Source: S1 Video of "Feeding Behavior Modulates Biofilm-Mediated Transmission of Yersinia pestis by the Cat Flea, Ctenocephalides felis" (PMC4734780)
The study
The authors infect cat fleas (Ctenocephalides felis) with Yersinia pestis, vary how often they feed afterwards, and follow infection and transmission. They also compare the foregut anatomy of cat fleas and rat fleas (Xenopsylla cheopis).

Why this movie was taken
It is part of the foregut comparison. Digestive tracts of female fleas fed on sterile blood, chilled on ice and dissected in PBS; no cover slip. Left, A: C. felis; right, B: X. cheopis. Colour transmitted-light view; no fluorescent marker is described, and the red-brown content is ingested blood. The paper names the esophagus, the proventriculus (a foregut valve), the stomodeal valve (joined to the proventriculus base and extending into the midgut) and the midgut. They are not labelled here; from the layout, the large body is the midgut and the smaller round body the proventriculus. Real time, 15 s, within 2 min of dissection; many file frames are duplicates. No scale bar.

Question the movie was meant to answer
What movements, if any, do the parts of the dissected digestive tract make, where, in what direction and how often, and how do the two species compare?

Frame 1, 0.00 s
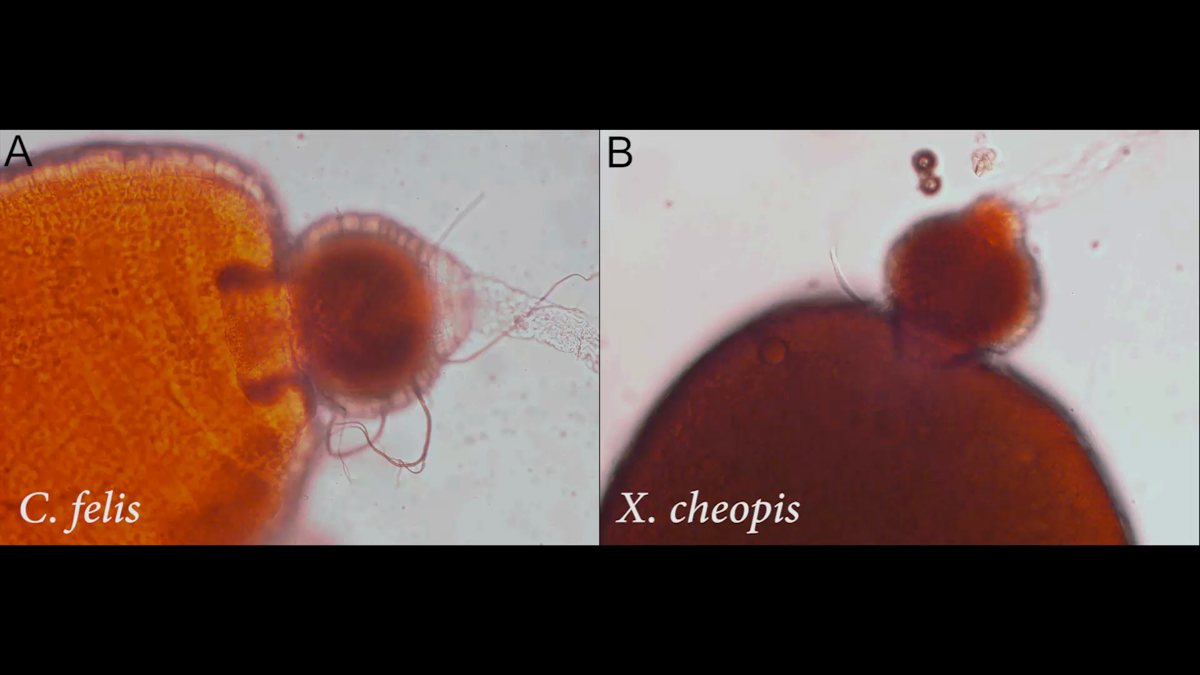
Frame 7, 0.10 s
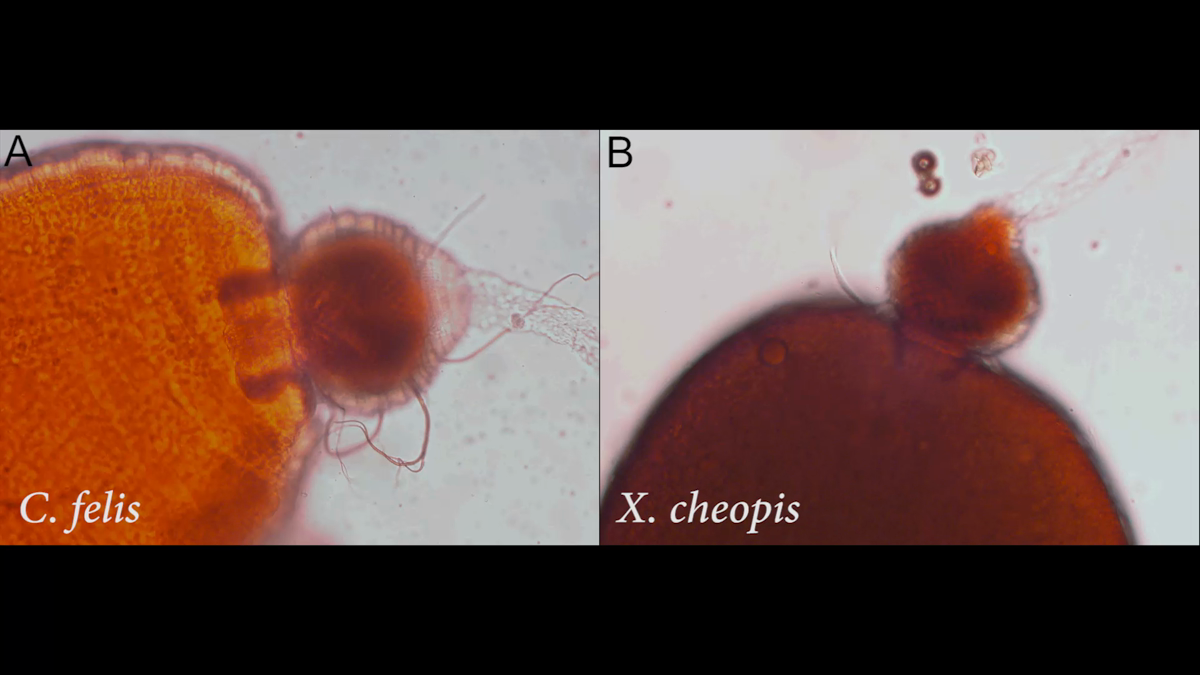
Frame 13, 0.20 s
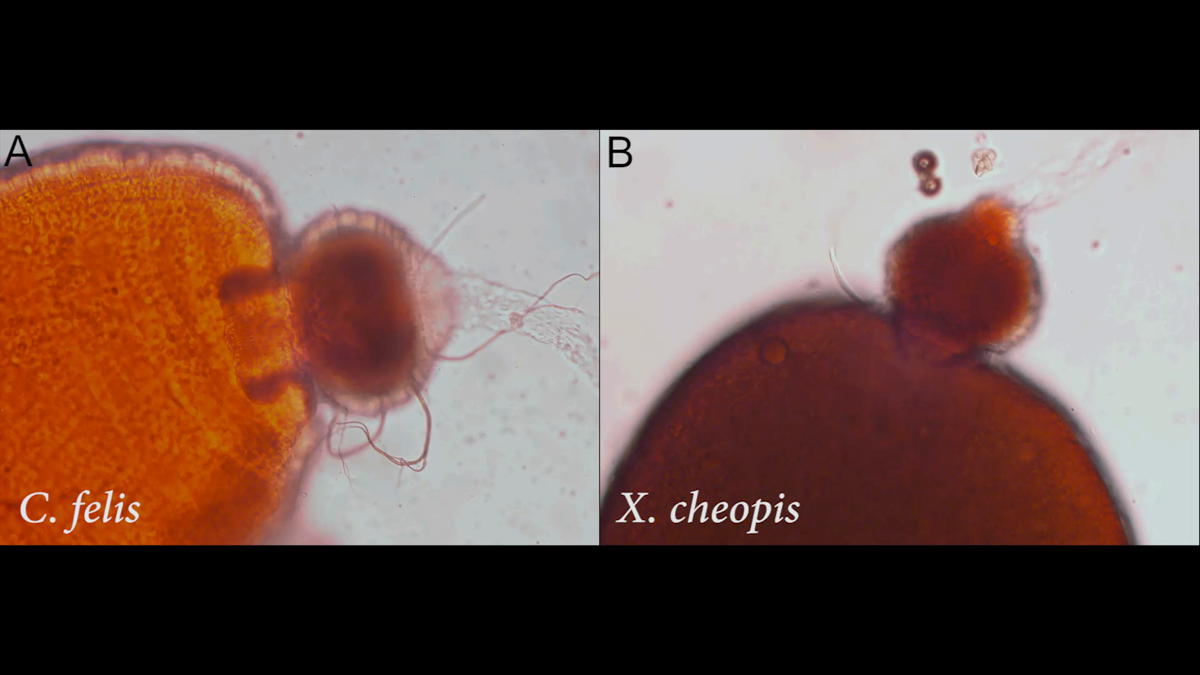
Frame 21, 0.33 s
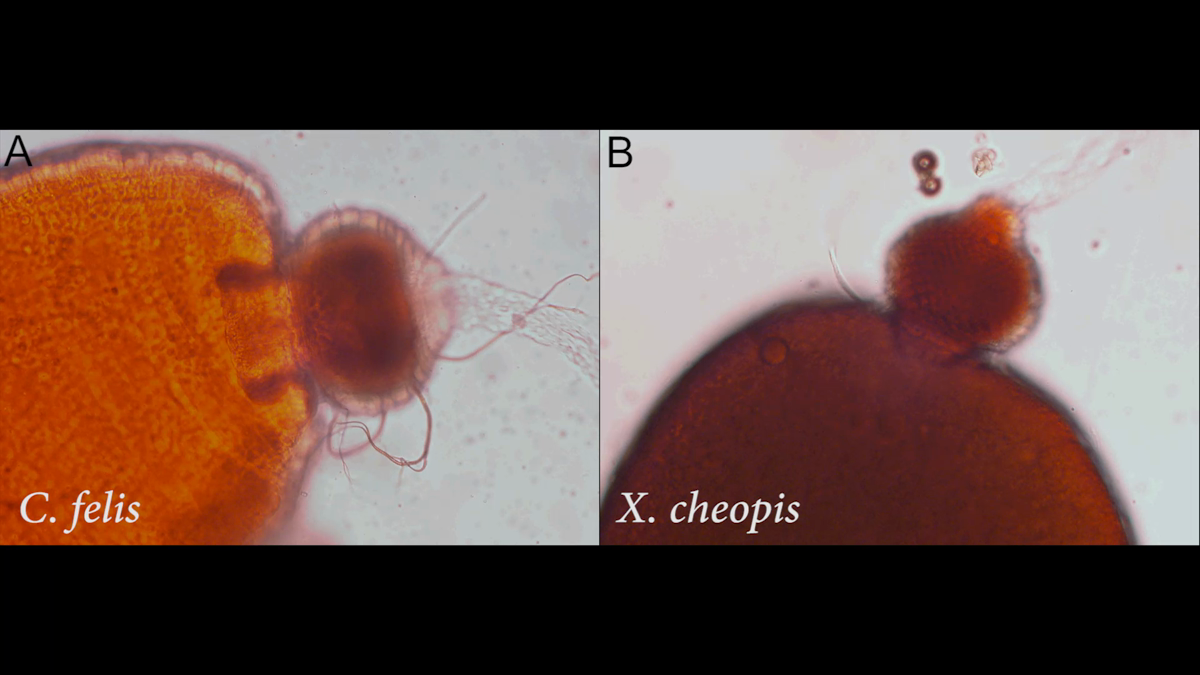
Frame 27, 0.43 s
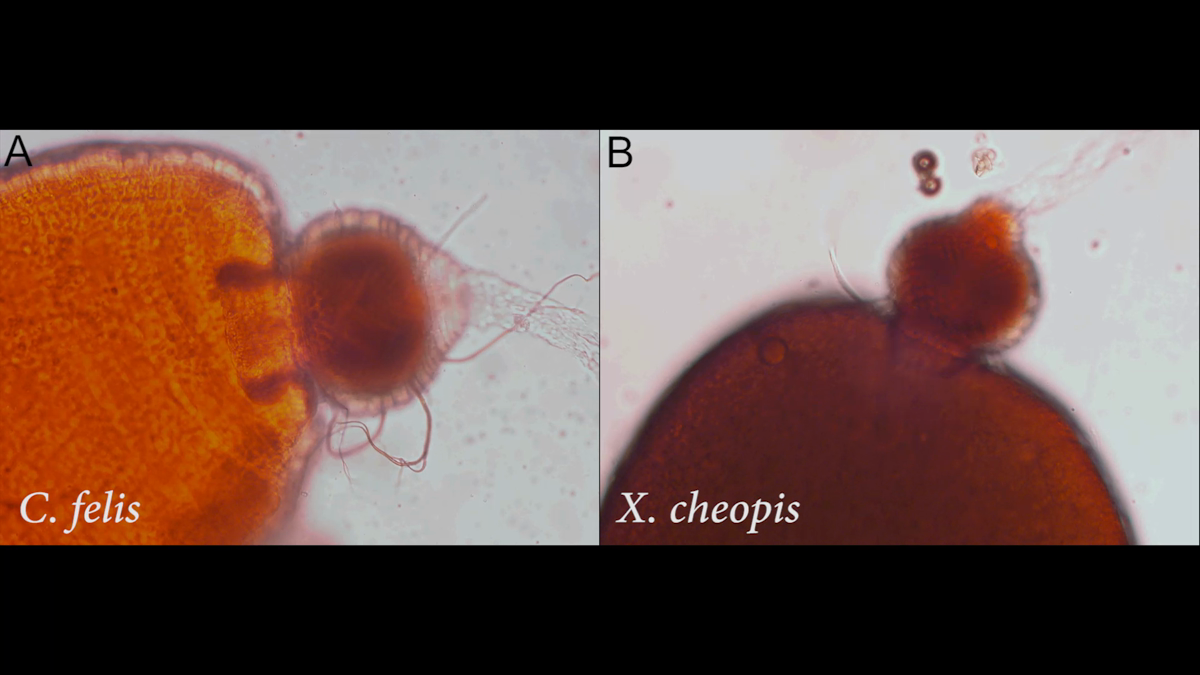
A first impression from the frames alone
The C. felis beat runs valve first, then esophageal face, so it may be a wave directed toward the mouth. Seen, and timed in the notes: on each beat the valve wall tilts inward and the midgut shoulder dips. The esophageal face of the chamber reaches full flattening about 0.05 to 0.1 s later, and the valve is straight again while the chamber stays short. The notes read this as a seal against leakage. A different inference is that activation spreads from the midgut end toward the esophagus, opposite to swallowing. Such a wave would push contents toward the mouth if it moved any, which would matter for regurgitation of bacteria. The gap reopening while the chamber is still squeezed fits a passing wave better than a lasting seal. No blood is seen entering the esophagus.

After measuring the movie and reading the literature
Flea gut valve twitches briefly before peak squeeze
In one dissected cat flea gut, a valve at the stomach entrance narrows slightly and reopens about a tenth of a second before the chamber in front of it is fully squeezed, yet both start moving together within the camera's limits, so the timing does not show a wave running toward the mouth.

The two tests that would settle a mouthward wave, beads in the meal and muscle calcium, cannot be run on this movie. The test that can be run, which part starts first, came out against it, at the limit of a 50 ms frame.

In this one cat flea gut the proventriculus beats about twice a second (31 beats). On each beat the valve walls tip toward each other, the midgut shoulder dips, and the esophageal face of the chamber is drawn toward the midgut. The first reader's sighting is right. The valve peaks before the face in 29 of 29 beats, by about 100 ms, with two independent measures agreeing. It is back below a quarter of its excursion at peak squeeze in 27 of 29 beats by one measure and 29 of 29 by the other. The gap never shuts: the walls approach by only 9-20%.

The inference of a wave toward the mouth needs later starts nearer the esophagus. The face starts in the same image as the valve in 20 of 29 beats, earlier in 7 and later in 2. The esophagus starts with it in 20, earlier in 6, later in 3. Shifting the face trace by one image was detected, and simulated sampling responds to an added 25 ms. That simulation shows sensitivity; it does not prove the delay is zero. The valve trace follows the speed of shortening (r = 0.80), not position, which fits a short pulse beside a longer contraction.

Three results lean the reader's way. Level crossings at 20% and 50% put the valve first by 27-73 ms, though its faster rise alone would do this. Wall-narrowing peaks near the base tend to precede or match the valve, and at the esophageal end they follow it in 29 of 29 beats. That end is mixed with axial shortening, but the order is real as peaks. A wave faster than the camera is not excluded.

Contents: the lumen darkens over 11-12% less area at peak squeeze and the esophagus does not redden. Displacement toward the midgut is inferred; flow through the gap was not resolved.

The source paper already says the valve contracts coordinately, that contractions are directed backward, and that the valve lacks actin stain. Its Figs 2, 7, 8 and 9 are static or unrelated. PMC5794196 reports no reflux in cat fleas. What remains new is the phase of a brief, partial valve movement, in one flea. Whether it is active or pulled, and what it does, is untested.

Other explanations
1. Mouthward activation wave (the reader's inference), about 12%. For: valve peak first in 29 of 29; base-first order of wall peaks. Against: onset face-later in only 2 of 29, esophagus later in 3 of 29. A wave faster than the frame rate remains possible. Transport to the mouth is a separate claim: no red enters the esophagus.
2. Esophagus-to-midgut spread, as the paper's wording may imply, about 10%. For: face earlier in 7 of 29. Against: ties in 20 of 29; valve peaks first in 29 of 29.
3. Other or mixed, including an artefact, about 8%. Artefact below 3%: flow and edge measures agree (0.99), and raw frames show the same.
Separate question, cause of the valve pulse, untested. (a) Passive, pulled by neighbouring neck muscle or flow, about 50%: the paper reports no actin stain of the valve; shoulder and notch move with it. (b) Active, about 35%: no opposite movement while the face returns (+0.3 px, SD 0.9), though a one-way tether would do this too. (c) Unknown, about 15%.
Function as a lasting seal (the notes' reading): against, since the gap narrows by only 9-20% and has reopened by peak squeeze. A brief partial restriction is not excluded.

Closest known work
PMC4734780 (opened, passages; source and nearest): same valve and beat, 'coordinately' contracting. Left as new: only the phase (peak 100 ms early in 29 of 29 beats, partial, reopened at peak squeeze).
PMC5794196 (opened, passages): contractions continue after feeding and pass contents between compartments; cat fleas showed no esophageal reflux, attributed in part to the muscle band. Infected fleas; no valve phase.
PMC7185726 (opened, passages): debates antiperistalsis and pulsation moving bacteria from midgut to proventriculus; no wave measured.
PMC5230758 (opened, passages): static foregut widths; no beat timing in passages returned.
PMC7746306, PMC12654628: not opened, search openings only. Six searches found no flea valve timing; older closed literature was not reachable.

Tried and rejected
Fractional thresholds as onset: they favour the valve but depend on its faster rise. Muscle-tile flow at the chamber top: unstable sign, replaced by edges. Lumen edges at x=415-430: invalid where the face crosses. Gap particle flow: too small to give a transport direction. X. cheopis as control: its edges peak at 0 to +50 ms, but the valve is hidden and beat detection was incomplete (27 beats, irregular). S2: signal near 2.67 Hz assuming 15 s; valve not visible. My earlier wording 'flicks shut' is withdrawn: the gap narrows by only 9-20%.

